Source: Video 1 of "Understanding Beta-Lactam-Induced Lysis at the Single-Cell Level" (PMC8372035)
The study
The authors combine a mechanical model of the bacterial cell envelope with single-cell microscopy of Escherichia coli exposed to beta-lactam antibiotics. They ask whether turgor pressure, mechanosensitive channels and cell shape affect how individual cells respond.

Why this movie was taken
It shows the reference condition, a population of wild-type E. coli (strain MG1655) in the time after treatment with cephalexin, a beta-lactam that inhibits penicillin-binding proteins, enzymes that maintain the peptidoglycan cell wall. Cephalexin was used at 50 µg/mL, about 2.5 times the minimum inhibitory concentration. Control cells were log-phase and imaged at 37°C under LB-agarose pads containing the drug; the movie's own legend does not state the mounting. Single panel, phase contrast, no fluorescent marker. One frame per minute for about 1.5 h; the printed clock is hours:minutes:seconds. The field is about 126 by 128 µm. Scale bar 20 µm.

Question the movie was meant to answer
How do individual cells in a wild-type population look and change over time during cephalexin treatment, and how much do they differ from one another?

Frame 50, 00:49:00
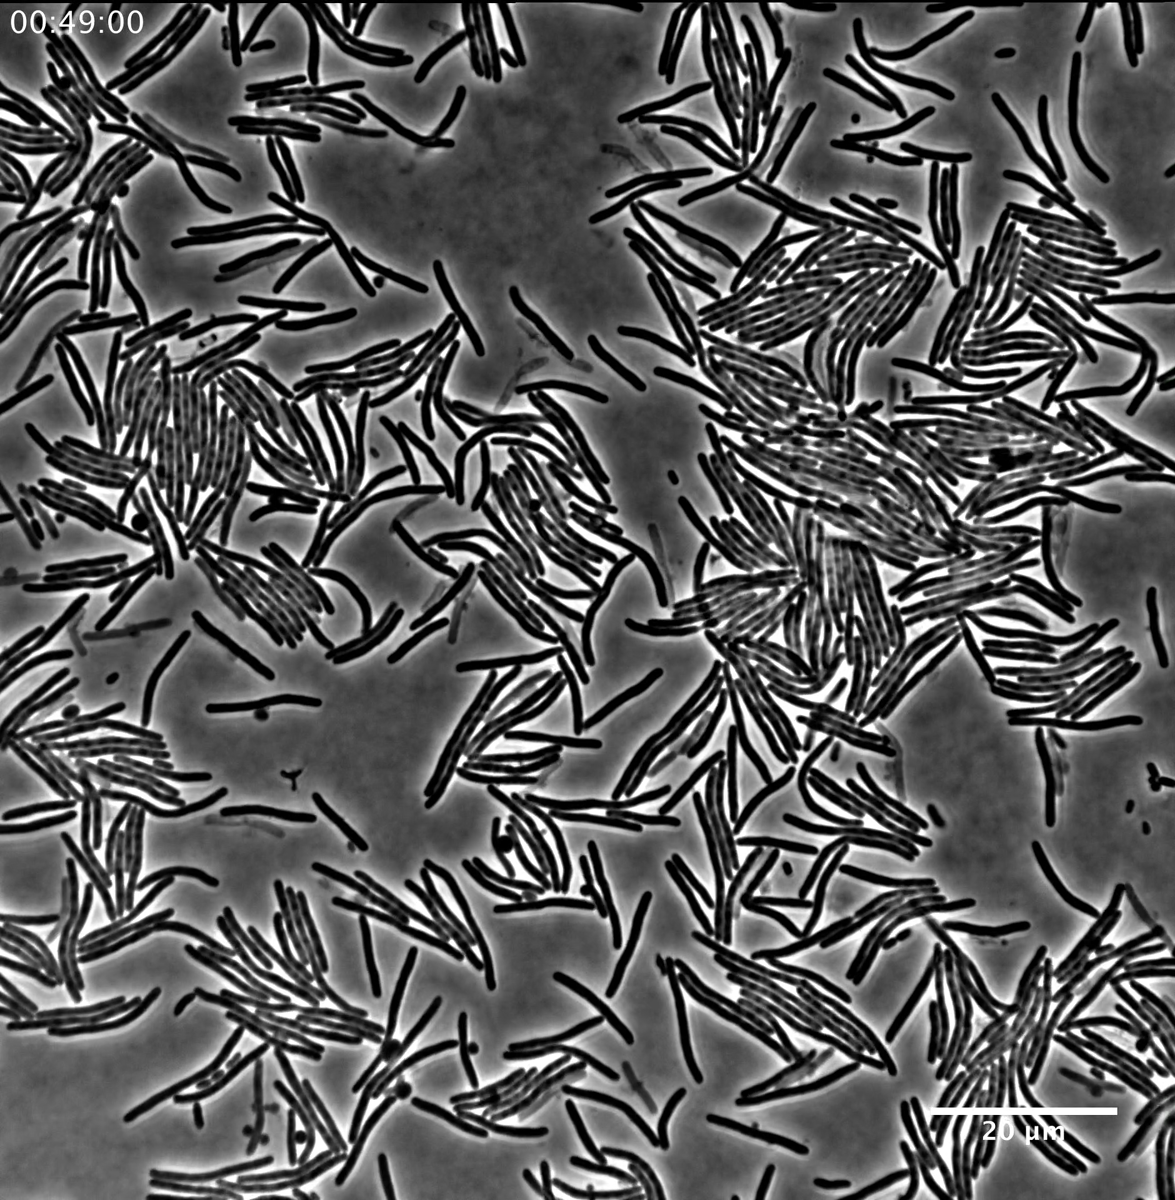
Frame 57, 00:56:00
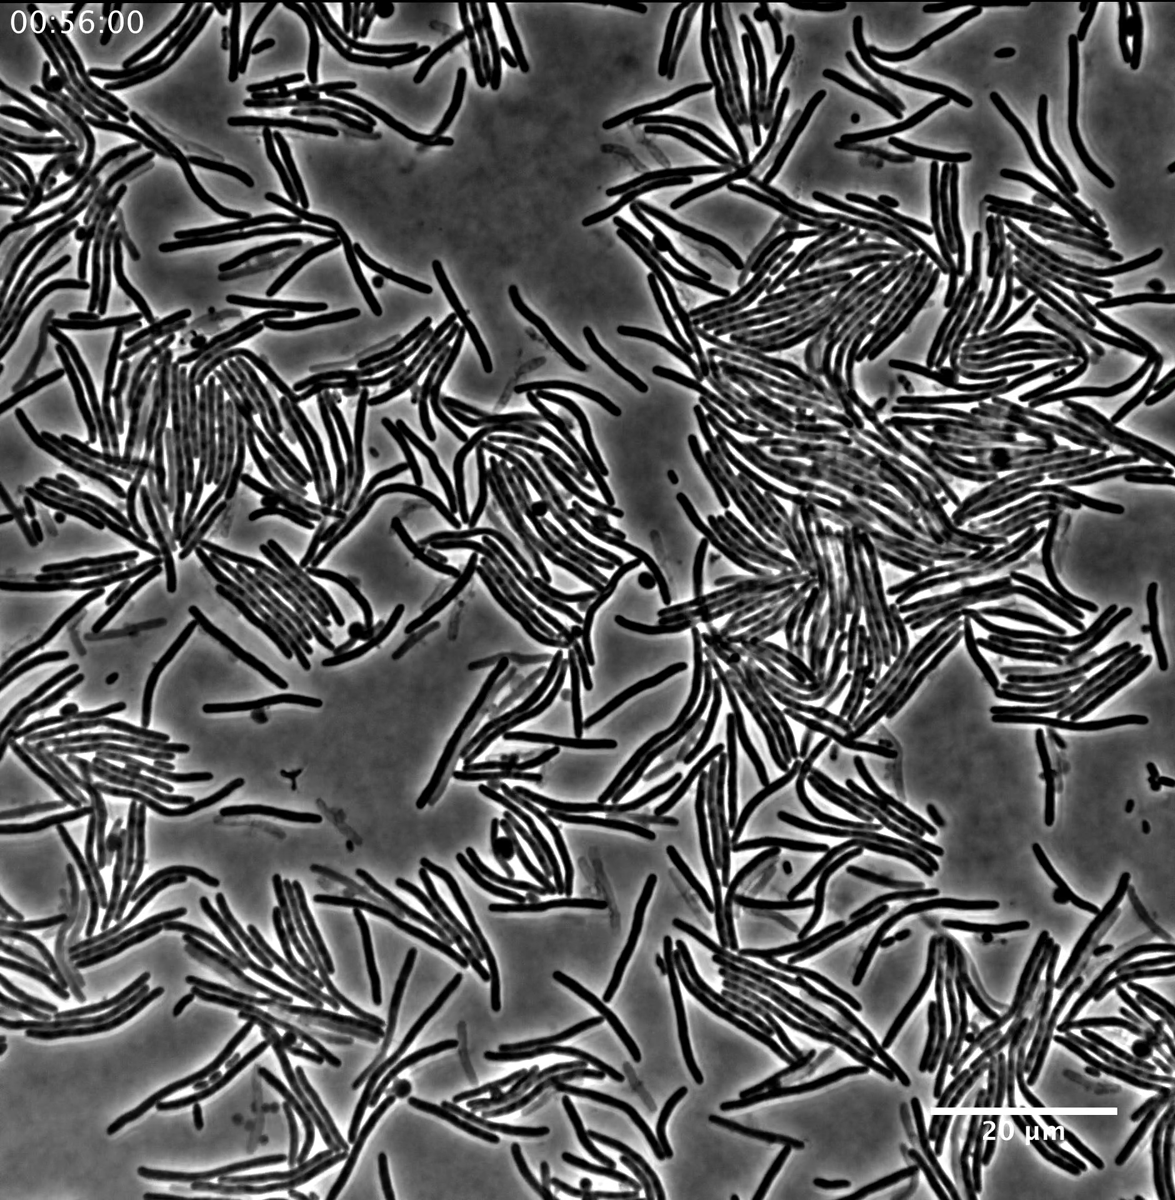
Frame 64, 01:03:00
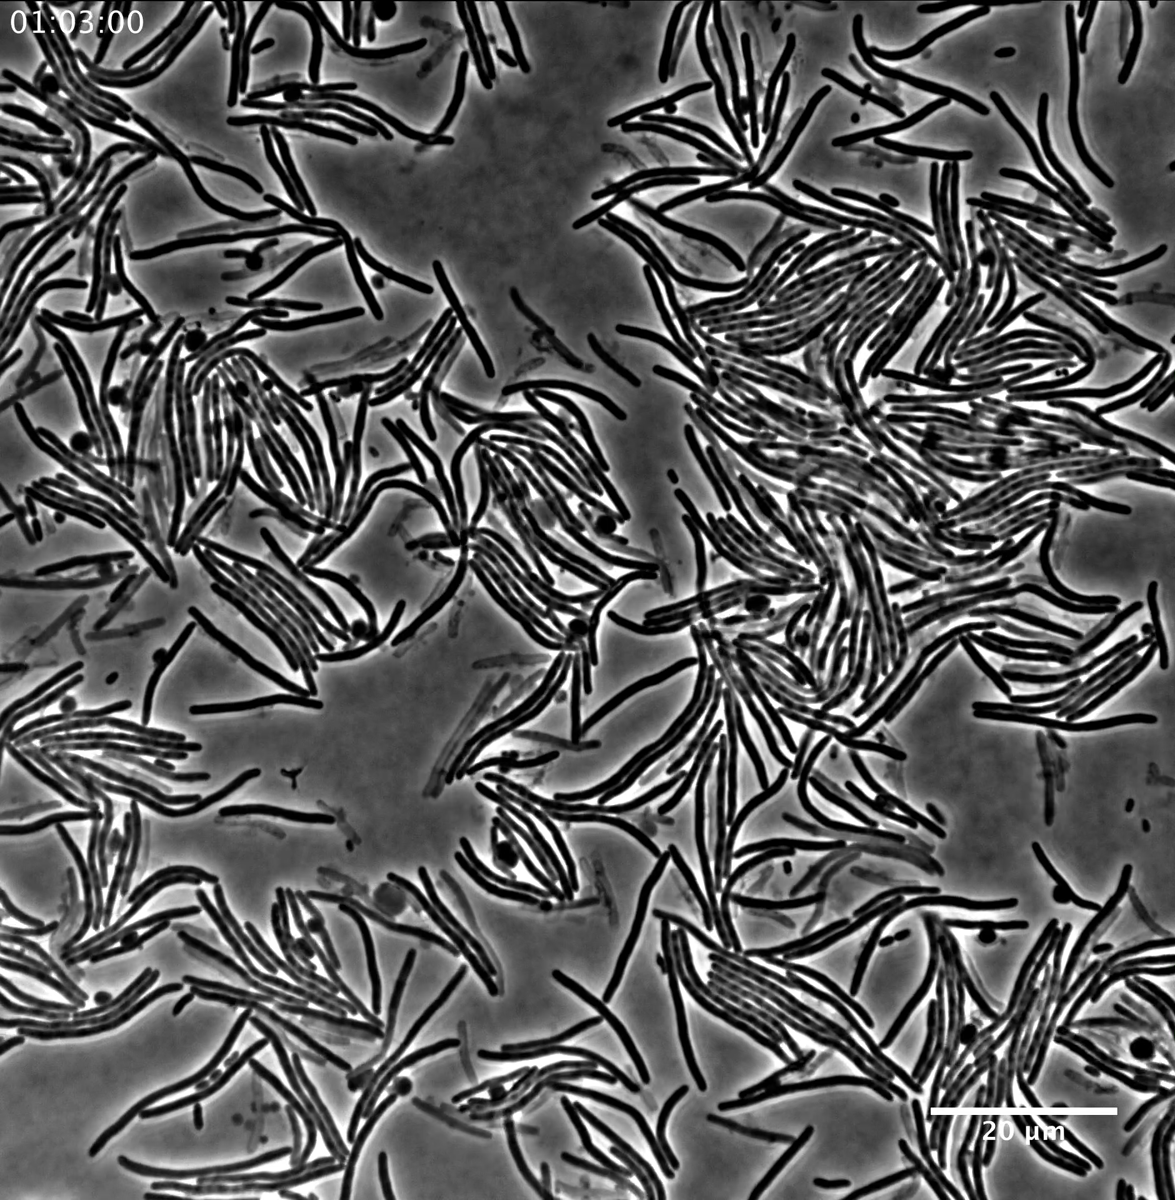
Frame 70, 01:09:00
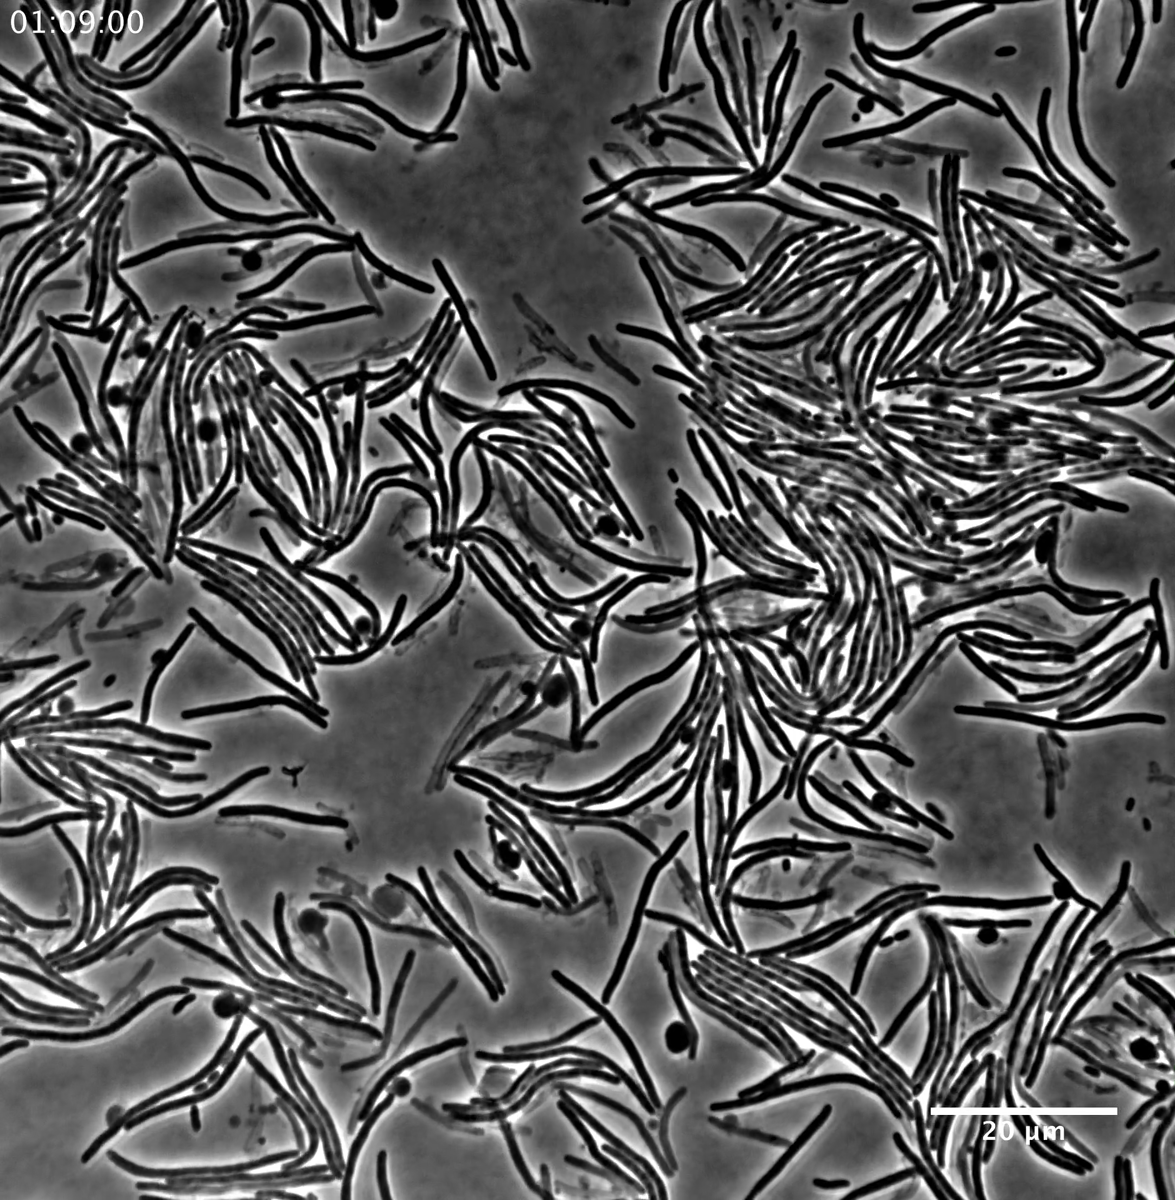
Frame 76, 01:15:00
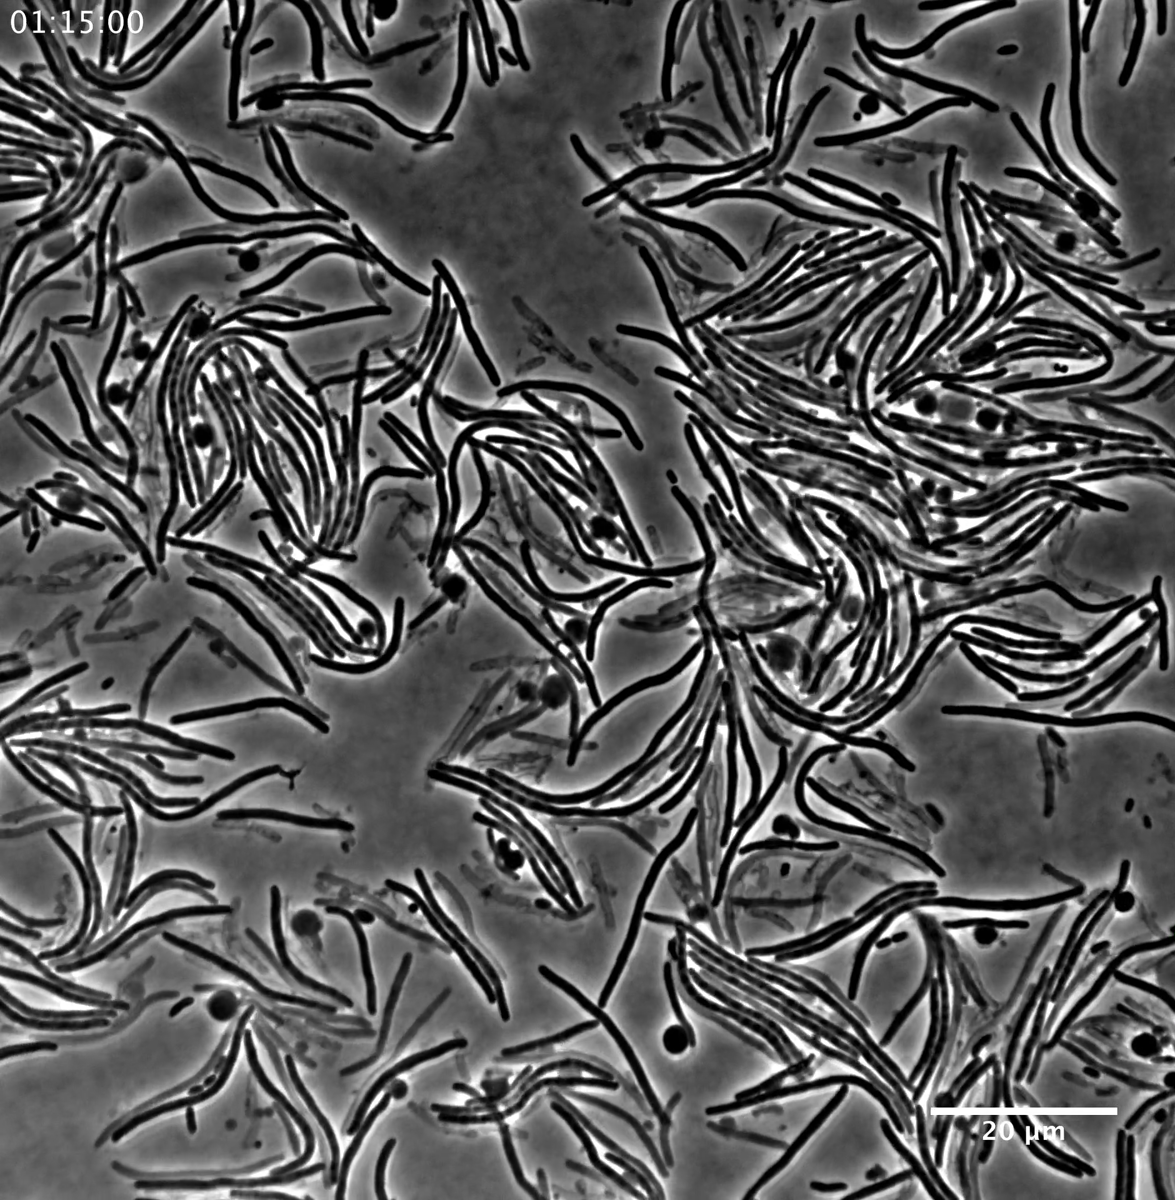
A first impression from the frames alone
Elongation pauses while a bulge is present and resumes after the bulge is lost. One rod gained only a few percent per interval while bulged, then lengthened by about 15% in the next six minutes after bulge loss. The other stayed near 9 µm for over 35 min while keeping dark contents, as unbulged rods went on elongating. This suggests a whole-cell effect of a local wall gap. Candidate causes are relaxed turgor, loss of membrane potential, or new cytoplasm filling the bulge instead of stretching the wall. The third is testable because total volume would keep rising while rod length stays flat. Only two cells support this.

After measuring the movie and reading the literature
Bulging rods shrink or stall; few regrow
In 12 of 13 drug-treated E. coli rods followed as a bubble of membrane pushed out through the wall, lengthening slowed or reversed (11 of the 13 shortened), and in three clear cases lengthening began again while the bubble was still visible, so losing the bubble is not what restarts it.

Untested first: no movie carries a turgor, voltage or wall-synthesis reporter, so every cause below is inferred. Cell selection was by eye and unblinded.

Cephalexin blocks division, so rods lengthen until a wall gap opens and membrane bulges out. The first reader saw two rods stop lengthening while bulged, one resuming after bulge loss.

The slowing is real in the cells counted. Of 13 bulging events (11 curated from Movies 1, 4 and 5, plus rod B and Movie 2), 11 shortened and 12 slowed or reversed against their own earlier rate. The 11 curated cells all fell below the median of time-matched unbulged rods, but only four were individually within its lowest 5 %, and rod A was not (0.062). One cell was already shortening before a bulge was seen.

Rod A grew at about 2.6 %/min, fell from 12.8 to 12.46 µm as the bud appeared and stayed there to f51 while thinning. Rod B grew at 2.4 %/min, stalled near f52, shrank to 8.7 µm and thinned by almost 30 %, starting slightly before the bulge was clear. Movie 2 shortened and thinned between samples 6.4 s apart as its bulge emerged. So the event is more a contraction than a pause. Relaxation of stretched wall, with cytoplasm moving into the bulge, fits best: estimated total volume was about flat across onset in A and B. Yet A's flat total also means its volume growth paused, which relaxation alone does not explain. In B, total volume later roughly doubled, mostly in the bulge, if the bulge is a sphere.

The reader's ordering is wrong. A regrew at 0.4, 1.1, then 1.9 %/min while its bulge was visible; the bulge vanished at f64, after which the rate was 2.2. B and case 13 also regrew with bulges present, near the slowed population rate. Case 4 lost its bulge and did not resume. A's bulge had nearly stopped expanding by f52-56, though it crept up 11 % more by f63; its bursting left the rod dark and growing. I infer it had sealed off, in this one rod of 13 events; a separate outer-membrane bleb is possible.

The source paper, the nearest work opened, has envelope relaxation, modelled constant volume and detachment under flow, and plots bulge lifetime and radius. Figs 3-4 and most supplementary pages, including Fig. S1, were not viewed. Yao 2012 and Wong and Amir 2019 were not opened, so contraction may already be in print. What may be new is rod-length kinetics and one spontaneous recovery.

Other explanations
1. Loss of membrane potential or metabolism as main cause (0.15): fits A's paused total volume; does not by itself give shortening within 6.4 s. Untested, may contribute.
2. Pure diversion of new cytoplasm without relaxation (0.1): predicts flat length, not shortening (11/13 shortened); A's total volume did not rise at first. Fits later B.
3. Segmentation or halo artefact (0.1 for length): pole ends of A and B are free and a path bending into the bulge lengthens the rod. But saturated black rods make widths and volumes threshold-dependent, and some other cells touch neighbours.
4. General late slowing: rejected for A and B at onset (unbulged median 1.88 %/min at f48-54), but accounts for much of the low rates after f70 (0.72 at f72, -0.15 at f78, 0.92 at f84). B's late 0.8 %/min is therefore not special.
5. Wall damage slows growth first, then bulge: not excluded in B and case 14.

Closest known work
Nearest opened: PMC8372035, the source. Same: envelope relaxation, near-constant volume (model), bulge detachment under flow. Left as new: the measured rod shortening, stall and, in one rod on this movie, regrowth before and after bulge loss. It cites Yao et al. 2012 and Wong and Amir 2019, likely prior reports of body shortening; neither came up in searches and neither was opened, so no priority is claimed. PMC12081710 (opened by keyword): saccharin gives filaments, growing bulges and lysis; no rod-length pause in passages read. PMC10333910 (not opened, abstract): filamentation extent versus lysis. PMC13712847 (not opened, abstract): beta-lactam spheroplasts revert after drug removal.

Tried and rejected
Plain thresholding merged A with a neighbour after f60; replaced by propagated watershed. Wrong-object first frames discarded (A f30, A f40, B f36). 17 of 28 automatic candidates dropped: neighbour contacts, poor paths, one ambiguous bulge owner. 'Bulge loss triggers regrowth' rejected: A regrew first, and case 4 lost its bulge at f55 without resuming, then paled. 'Pause lasts as long as the bulge' rejected in A, B and case 13 (regrowth 0.8 %/min with protrusion still present); case 16 (about 1.0 %/min) agrees but bulge ownership is uncertain.

